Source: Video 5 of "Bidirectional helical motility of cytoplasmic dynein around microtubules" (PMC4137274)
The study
The authors use purified proteins, not cells, to follow yeast cytoplasmic dynein in three dimensions. A microtubule is suspended as a bridge between two 2 µm polystyrene beads fixed to the glass, so that motors can reach all its sides. A 0.5 µm cargo bead carrying many motors is brought to the bridge with an optical trap, which is turned off once the bead attaches and starts to move.

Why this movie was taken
It is the example for cargo beads coated with monomeric Dyn331kD, a tail-truncated, single-headed dynein that is not processive on its own. It tests motors without a head-head arrangement. One bright-field panel; time resolution 100 ms, printed clock 0.0 to 73.6 s. The brightness of the cargo bead's centre reports its height: brighter when higher in z, darker when lower, over about ±250 nm. The caption does not say whether a fluorescent image of the microtubule is overlaid. The scale bar's length is not given.

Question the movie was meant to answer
How does a cargo bead carried by monomeric dyneins move relative to the microtubule, in the image plane and in height?

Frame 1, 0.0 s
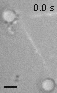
A single microtubule hangs between two 2 µm anchor beads, so dynein can reach its whole circumference, which a microtubule lying on glass would not allow. The line joining the beads is most likely this bridge. A second faint filament runs off to one side near the upper bead, probably another microtubule. A 25 nm filament has almost no contrast in ordinary bright field, so these lines are probably a fluorescence image laid over the recording, as a companion movie's caption states. They then mark the track but cannot report how it bends.

Dynein's AAA+ ring hydrolyses ATP, which swings its linker and changes how tightly the stalk tip grips tubulin, giving net stepping toward the minus end. Native dynein pairs two heads, so one can hold while the other steps. Dyn331kD has only one head and soon lets go when alone, but many on a 0.5 µm bead can share the work, some bound while others step. If the bead still circles the microtubule as it advances, sideways stepping does not require paired heads. Circling would appear as side-to-side displacement coupled to brightening and darkening of the bead's centre as it rises and falls.

The cargo bead is probably already on the bridge. A faint bright spot lies just past the middle, about 0.2 µm to the side facing away from the second filament, which would place the bead on that flank slightly above mid-height. The filament's polarity cannot be read from this frame, so the minus end is unknown until the bead moves.

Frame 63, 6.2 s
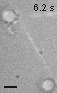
The monomeric dyneins carry their bead over the top of the microtubule and down the flank facing the second filament. The bead starts as a faint bright spot on the opposite flank, brightens as it moves over the track between about 1 and 2.5 s, then loses its bright centre at 3.2 to 4.0 s as it passes mid-height on the new flank. By 4.6 s it is dark, and so low, and it stays dark on that flank to 6.2 s. Contrast fades and returns at the same place on the track, so this is one bead throughout, not a second one arriving. The sideways shift is about 0.6 µm, near the full orbit width of a 0.5 µm bead held close to a microtubule.

The bead also advances about 0.5 µm toward the lower anchor, so that end may be the minus end. Bound single heads could let the bead circle by releasing and rebinding on neighbouring protofilaments, without paired heads. Thermal swinging could also contribute, so part of one turn doesn't yet show directed rotation.

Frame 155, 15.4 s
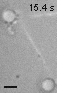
The monomeric dyneins carry their bead to the other side of the microtubule, probably passing beneath it, as it continues slowly toward the lower anchor. The bead stays dark and therefore low on its original flank, barely advancing between 9.2 and 12.4 s. By 14.0 s it is crossing the filament, and by 15.4 s it sits on the opposite flank with less contrast, as if rising. The shift across is about 0.5 µm, near the orbit width of a 0.5 µm bead held close to a microtubule, while the advance is only about 0.25 µm. An off-track bead keeps its position and darkness, so drift or refocusing doesn't explain this.

With the proposed start on top, this continues the same turn, strengthening the case for circling by single heads. The pause followed by a quick crossing may mean that bound motors held the bead until some released and others rebound around the lattice. A thermal swing during partial detachment remains possible.

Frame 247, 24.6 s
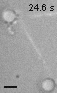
The monomeric dyneins carry their bead through a complete turn around the microtubule, in the same sense as the previous turn. The low-contrast bead at 15.4 s brightens as it climbs the far flank by 16.8 s, is over the track at about 18.8 s, and drops through mid-height on the flank facing the second filament at 19.6 to 20 s. It passes dark beneath the track at 21.4 to 23.2 s, and by 24.6 s has nearly lost contrast, probably rising again on the far flank. Repeated circling in one order makes the thermal swing I kept open an unlikely explanation.

This turn takes about 9 s, against roughly 15 s for the first, and advances the bead only about 0.3 µm toward the lower anchor. Protofilament supertwist has a pitch of about 6 to 9 µm in 14-protofilament microtubules (PMC4569553), so the motors must be changing protofilaments. Bound heads probably rebind with a slight sideways bias, so many single heads together generate torque without head-head coordination. The sense of circling matches the companion recording captioned right-handed and is opposite to those captioned left-handed, so this is probably a right-handed helix, provided the recordings are displayed in the same orientation.

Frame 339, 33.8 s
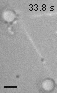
The monomeric dyneins take their bead through about three-quarters of another turn in the same sense, which confirms that the nearly invisible bead at 24.6 s was rising on the far flank. It is bright on top by 26.0 s and slides across to the flank facing the second filament while still bright, dimming slightly by 30.8 s. It then drops through mid-height between 31.2 and 31.6 s and is clearly dark by 32.4 s; by 33.8 s it is darker and almost directly beneath the track.

The bead also advances about 0.5 µm toward the lower anchor, roughly 50 nm/s, supporting that end as the minus end. The pace is uneven, with several seconds spent high and then a quick descent. Probably the set of bound heads keeps changing: the bead moves slowly while many hold it, then swings when some let go. Thermal motion may speed such a swing, but repeated same-sense turns need a sideways bias from the motors, here without paired heads.

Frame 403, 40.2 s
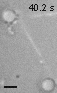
The monomeric dyneins swing their bead up the flank facing away from the second filament, continuing the turn in the same sense. The bead lingers low beneath the microtubule until about 37 s, rocking by about 0.15 µm toward the flank facing the second filament and back while it stays dark. It then shifts to the far flank by 38.0 s, almost loses contrast at 39.2 s as it rises through mid-height, and is bright, and so high, by 40.2 s. Although already high, it has not yet crossed back over the track.

The bead advances only about 0.2 µm toward the lower anchor while moving about 0.3 µm sideways, so forward and sideways motion are loosely coupled. This turn is slower than the last, already taking about 14 s since the previous bright phase on top. Probably a few tightly bound heads stalled the bead underneath until they released and others rebound around the lattice, because the ascent itself then takes only about 2 s.

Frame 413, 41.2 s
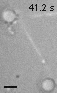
The monomeric dyneins bring their bead up from the far flank to over the microtubule, completing another turn in the same sense. The bead's centre stays bright as it shifts about 0.3 µm onto the track, while it advances less than 0.1 µm toward the lower anchor. More than half of the sideways shift falls between 40.4 and 40.8 s; the bead then slows near the top.

That burst, roughly 0.4 µm/s, far exceeds the average advance along the track, but the motors need not step that fast. A microtubule is only about 25 nm wide, so moving the attachment by one of its roughly 13 protofilaments, a few nanometres, could swing the bead centre more than 0.1 µm. Probably a few heads released and others bound one to three protofilaments over, with thermal motion helping the swing. This turn has taken about 15 s from one crossing of the top to the next, about twice the quickest, as expected if the number of bound heads varies.

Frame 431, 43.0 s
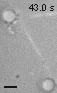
The monomeric dyneins carry their bead from the top of the microtubule down to its underside, starting another turn in the same sense. The bead stays bright, and so high, until 42.2 s while edging about 0.2 µm toward the flank facing the second filament. It nearly loses contrast at 42.4 to 42.6 s as it drops through mid-height on that flank, and by 42.8 to 43.0 s it is dark and almost beneath the track. There it overlaps the bright line marking the microtubule, which hides much of its contrast. The bead advances about 0.2 µm toward the lower anchor.

The bead spends only about a second on top, against several seconds last time, which suggests that the dwell isn't set by one fixed site on the lattice; more likely it depends on how many heads happen to be bound. A separate faint bright spot appears one to two micrometres away on the other side from 42.6 s. Since the bound bead is on the track in the same frames, this is another bead, moving freely.

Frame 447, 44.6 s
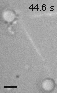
The monomeric dyneins keep their bead bound beneath the microtubule and edge it about 0.1 µm toward the lower anchor. The bead stays dark, and so low, in every frame from 43.0 to 44.6 s and within about 0.1 µm of the track, hard to see only because the bright line marking the microtubule lies over it. Its sideways position hardly changes, so the turn pauses underneath while slow advance continues at roughly 60 nm/s. Probably several heads hold the bead here, enough to resist a swing but still free to exchange and creep forward.

A second bead wanders 2 to 4 µm away, on the side facing away from the second filament, changing from dark to bright and jumping 1 µm or more within a few tenths of a second. Such jumps fit free diffusion of a 0.5 µm bead, with no steady direction. The contrast is instructive: the bound bead stays within about 0.1 µm sideways over the same time, which shows how firmly a team of single heads can tether it.

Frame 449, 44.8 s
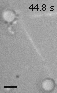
The monomeric dyneins still hold their bead low beneath the microtubule, and over these 0.2 s it does not visibly move. The dark bead remains on the track line, shifting by less than 0.05 µm, whereas a free 0.5 µm bead in water should move roughly 0.6 µm along each axis in that time. At about 50 nm/s the motors would advance it only 10 nm, too little to see, so stillness here says the tether holds, not that the motors have stopped.

The whole image is slightly dimmer at 44.8 s, so bead height has to be judged against its surroundings; on that basis the bead's height is unchanged. The separate, freely diffusing bead about 3 µm away fades into the background, probably by moving above or below the narrow range in which brightness reports height.

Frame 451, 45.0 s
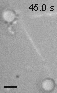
The monomeric dyneins keep their bead beneath the microtubule, unchanged in height and position over another 0.2 s. The dark bead is still on the track line, so the pause underneath that began near 43 s continues while at least some heads stay bound. With no measurable step, this interval cannot separate heads that are stalled from heads that are slowly exchanging.

A very faint pale patch several micrometres away, on the side facing away from the second filament, is probably the free bead near the edge of the visible height range. The filaments look the same as before once the brief whole-image dimming at 44.8 s is allowed for. As they are probably a superimposed still image, they say nothing about whether the bridge bends under its load.

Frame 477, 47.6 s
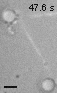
The monomeric dyneins still hold their bead beneath the microtubule and move it about 0.25 µm toward the lower anchor, faster than the usual 50 nm/s. The bead stays dark throughout, darkest near 47.0 s, so it remains low. After sitting almost directly below the track until 46.8 s, it swings about 0.2 µm toward the flank facing the second filament by 47.6 s and pales, as if rising slightly on that side. That is against the usual sense, since beneath the track the bead normally moves toward the far flank.

Probably few heads are bound here, so the bead rocks about its attachment while those heads carry it forward; a short backward swing then needs no reversal of the motors' sideways bias. A second, free bead passes 2 to 3 µm away, bright at 46.6 s and dark by 47.0 s, while the bound bead stays on the track. The two are therefore clearly separate, and the free one has no bearing on whether the cargo stays attached.

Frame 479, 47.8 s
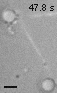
The monomeric dyneins keep hold of their bead as it swings back beneath the microtubule. Within 0.2 s it returns about 0.1 µm toward the track line from the flank facing the second filament, and its centre darkens against its surroundings, so it sits lower again. The short excursion at 47.6 s thus reverses at once, as expected if the bead is rocking thermally on a few attached heads. A motor-driven advance of about 10 nm in this time would be too small to see.

A bright spot appears about 3 µm from the track, on the side facing away from the second filament, where nothing stood out before. The bound bead is visible in the same frame, so this is the separate, free bead diffusing back into the visible height range. Its sudden appearance shows how quickly an untethered bead moves, while single heads confine the cargo to about a tenth of a micrometre.

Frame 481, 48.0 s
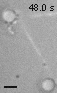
The monomeric dyneins keep their bead bound beneath the microtubule, now slightly lower and just to the far side of the track. Its centre darkens again and shifts about 0.1 µm toward the flank facing away from the second filament, with almost no advance. Beneath the track this is the usual direction of circling, but over 0.2 s it continues the rebound from 47.6 s and is probably mostly thermal swinging on the attached heads. A few single heads gripping a 25 nm filament would leave a 0.5 µm bead free to rock.

The bright spot about 3 µm away is gone, while the bound bead remains. This fits a separate, free bead diffusing out of focus, as unbound motors cannot restrain it. A dark spot farther out holds its position and stays dark, so it is probably stuck to the glass below the bridge, in keeping with dark meaning low.

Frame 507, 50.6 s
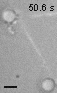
The monomeric dyneins carry their bead out from beneath the microtubule and start it up the flank facing away from the second filament. The bead stays dark to 49.6 s while drifting about 0.1 µm toward that flank, almost loses contrast at 49.8 to 50.2 s, and by 50.4 to 50.6 s shows a weak bright centre about 0.4 µm from the track. It has therefore just passed mid-height on the flank, the step that followed the low phase in earlier turns.

While still underneath, the bead advances about 0.15 µm toward the lower anchor, so forward stepping continues at or above the usual 50 nm/s before the climb. It has spent about 7 s below the track in all, and the rise through mid-height takes less than a second. Probably a few bound heads anchored the bead there until some let go and others gripped protofilaments further around. A free bead passes within about 1.5 µm of the track at 49.6 to 50.2 s, changing from dark to bright, while the bound bead is still visible, so the two are separate.

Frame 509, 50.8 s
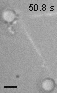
The monomeric dyneins keep hold of their bead and carry it up the flank facing away from the second filament. The weak bright centre already present at 50.6 s becomes stronger against its surroundings, and stays about 0.4 µm to that side of the track, so the bead is now clearly above mid-height. Dark, then almost without contrast, then bright on this same flank is the order seen at 38 to 40 s, so the climb repeats the earlier path.

The change is gradual, spread over the past half second, with no jump to mark a new attachment. It is still quick compared with the long dwell below. Probably a few anchoring heads let go and others gripped protofilaments further around, with thermal motion helping the swing. A bead staying within about 0.05 µm for 0.2 s is tethered, not passing freely.

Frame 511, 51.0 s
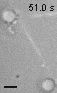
The monomeric dyneins still hold their bead and carry it higher up the flank facing away from the second filament. The bead's centre brightens clearly in 0.2 s while shifting only about 0.05 µm. A free 0.5 µm bead should diffuse roughly 0.6 µm along each axis in that time, so staying put beside the track again points to attachment.

Rising with almost no sideways shift is what an orbit predicts on the flank, where the path runs mainly vertically; sideways motion should dominate nearer the top. The bead has not yet crossed over the microtubule, so this turn is incomplete. Probably a few heads have rebound on protofilaments further around, and the bead is swinging up over its new attachment, with negligible forward advance.

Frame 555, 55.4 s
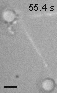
The monomeric dyneins carry their bead from the far flank over the top of the microtubule, completing another same-sense turn. The bead stays bright, and so high, while shifting about 0.4 µm sideways onto the track. Most of that shift falls between 51.6 and 53.2 s; afterwards the bead lingers near the top, slightly toward the flank facing the second filament. It advances only about 0.2 µm toward the lower anchor, close to the earlier 50 nm/s.

About 12 s separates this crossing of the top from the one near 41 s, within the range of the other turns. The bead was bound throughout: down the flank facing the second filament at 42.4 s, beneath the track for about 7 s, then up the far flank.

From 55.2 s the bright centre dims and narrows while still near the track, possibly starting its descent. Probably bound heads rebind with a sideways bias as it swings over, then more heads engage and slow it. Repeated turns again argue that the torque needs no head-head coordination.

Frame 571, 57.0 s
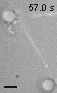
The monomeric dyneins let their bead dip from the top of the microtubule and then bring it back up, advancing it about 0.1 µm toward the lower anchor. The bead's centre fades and narrows almost to background by 56.0 s, then recovers from 56.2 s and is brighter at 56.8 to 57.0 s than at 55.4 s, so the descent that seemed to begin at 55.2 s reversed within about a second. Fading with narrowing is how the bead looks when it nears mid-height in the earlier turns.

The bright centre stays about 0.1 µm toward the flank facing the second filament throughout. A full drop to mid-height should displace the bead by roughly 0.25 µm, although near mid-height bright and dark halves appear side by side, so its true position is less certain. The dip is therefore either a partial step down that flank and back, or the bridge bending in height, which the drawn track, probably a still image, could not show. Rocking on a few bound heads is the simplest cause. Brightness alone doesn't establish rotation; it must be paired with sideways movement.

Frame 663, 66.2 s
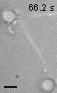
The monomeric dyneins carry their bead through one more full circuit and advance it about 0.5 µm toward the lower anchor, then let it swing back. The bead is bright near the top until about 59 s, loses its bright centre at 60.0 s on the flank facing the second filament, and is dark beneath the track at 60.4 to 61.0 s. By 61.4 s it is bright on the far flank, and by 63.2 s it is back over the track. This is the usual order, with the passage underneath lasting only about a second, against about 7 s in the previous turn.

The next move differs. From 64.4 s the bead fades from just past the top to almost no contrast by 65.4 s, then reappears on the far flank and is bright there by 66.0 s. It never turns dark, so a passage underneath isn't seen, and a swing back against the usual sense is more likely, though a very fast circuit isn't excluded. The bead sits about 0.4 µm from the track on that flank. Probably few heads are bound, so the bead can both whip around and rock back while forward speed stays near 50 nm/s.

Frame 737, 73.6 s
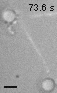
The monomeric dyneins still hold their bead and advance it about 0.3 µm toward the lower anchor, roughly 40 nm/s, but sideways it swings rather than completing a turn. The bead stays bright on the far flank until about 67.4 s with almost no advance. At 68 to 70 s its bright centre dims but also spreads as it moves inward, which suggests the bead is rising beyond the height where it looks brightest, not sinking. It is bright just past the track at 70.8 to 71.2 s, having crossed the top in the usual sense while advancing more quickly. By 73.6 s it has dimmed, this time without spreading, and slipped about 0.25 µm back toward the far flank, against the usual sense and probably slightly lower.

No dark, low phase appears, so no turn is completed here. Rocking on a few bound heads is likely; a bridge that slopes near the anchor might add to the height change. As the recording ends, the bead is about 1 µm short of the anchor. The earlier same-sense turns still show that single-headed dyneins, acting together, can generate torque without head-head coordination, though unevenly and with apparent reversals.

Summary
Single-headed Dyn331kD dyneins, none processive alone, probably work as a team: while some hold the suspended microtubule, others release, use ATP and rebind. Their bead is already attached at 0.0 s, as a faint bright spot on the flank facing away from the second filament, and it stays attached to the end. It advances about 3.5 µm toward the lower anchor in 73.6 s, roughly 50 nm/s, so that end is probably the minus end. As it goes it circles: over the top, down the flank facing the second filament, beneath, and up the far flank. It crosses the top near 2.4, 19, 26, 41, 53 and 63 s, giving five same-sense turns of about 7 to 16 s. From 43 to 50 s it is dark beneath the track, where the bright line marking the microtubule hides it; a spot wandering micrometres away is a separate, free bead. After about 64 s the bead advances but rocks between the top and the far flank. Sideways rebinding by bound heads probably supplies the torque.

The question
Monomeric dyneins move the bead along a helix: it advances persistently while its sideways position and height change together in a fixed order for five turns. Each turn advances it about 0.4 to 0.7 µm. The bead is high when it crosses toward the flank facing the second filament and low when it crosses back, which simple side-to-side rocking would not give. So paired heads are not required for sideways motion or for a consistent sense of rotation. That sense matches the companion recording captioned right-handed and is opposite to those of kinesin-1 and GST-Dyn331kD captioned left-handed, so this run is probably right-handed, if the recordings are displayed alike. Two limits remain. Near mid-height the bead shows bright and dark halves side by side, so its position is uncertain there by 0.1 to 0.2 µm, and one bead cannot establish typical behaviour.

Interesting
First, rotation is jerky: the bead lingers beneath the track for about 6 to 7 s (32 to 38 s, 43 to 50 s), yet passes under in about 1 s at 60 to 61 s. A changing number of bound heads could explain this. Beads driven by monomeric kinesin-6 also circle with more fluctuation than those driven by the dimer (PMC7876049). I am sure of the pauses, less of the cause. Varying motor density and ATP, with faster three-dimensional tracking, would test it.

Second, circling gives way to rocking after about 64 s while forward speed stays near 40 to 50 nm/s, and the bead also creeps forward while it pauses underneath. Torque and forward motion may therefore be separable, or the bridge near the anchor may hinder rotation. In other work, dynein-driven beads facing a wall rotated around the microtubule without advancing (PMC6783262). Confidence is moderate. Longer bridges, and runs started at different distances from the anchor, would distinguish these.

Third, the pitch is far shorter than the 6 to 9 µm supertwist of 14-protofilament microtubules (PMC4569553), so motors probably change protofilaments. In that study, microtubules gliding on mammalian dynein also turned with short, variable pitches, mostly 0.5 to 3 µm. I am fairly confident of this. Microtubules with known protofilament numbers would test how far the lattice guides the path.

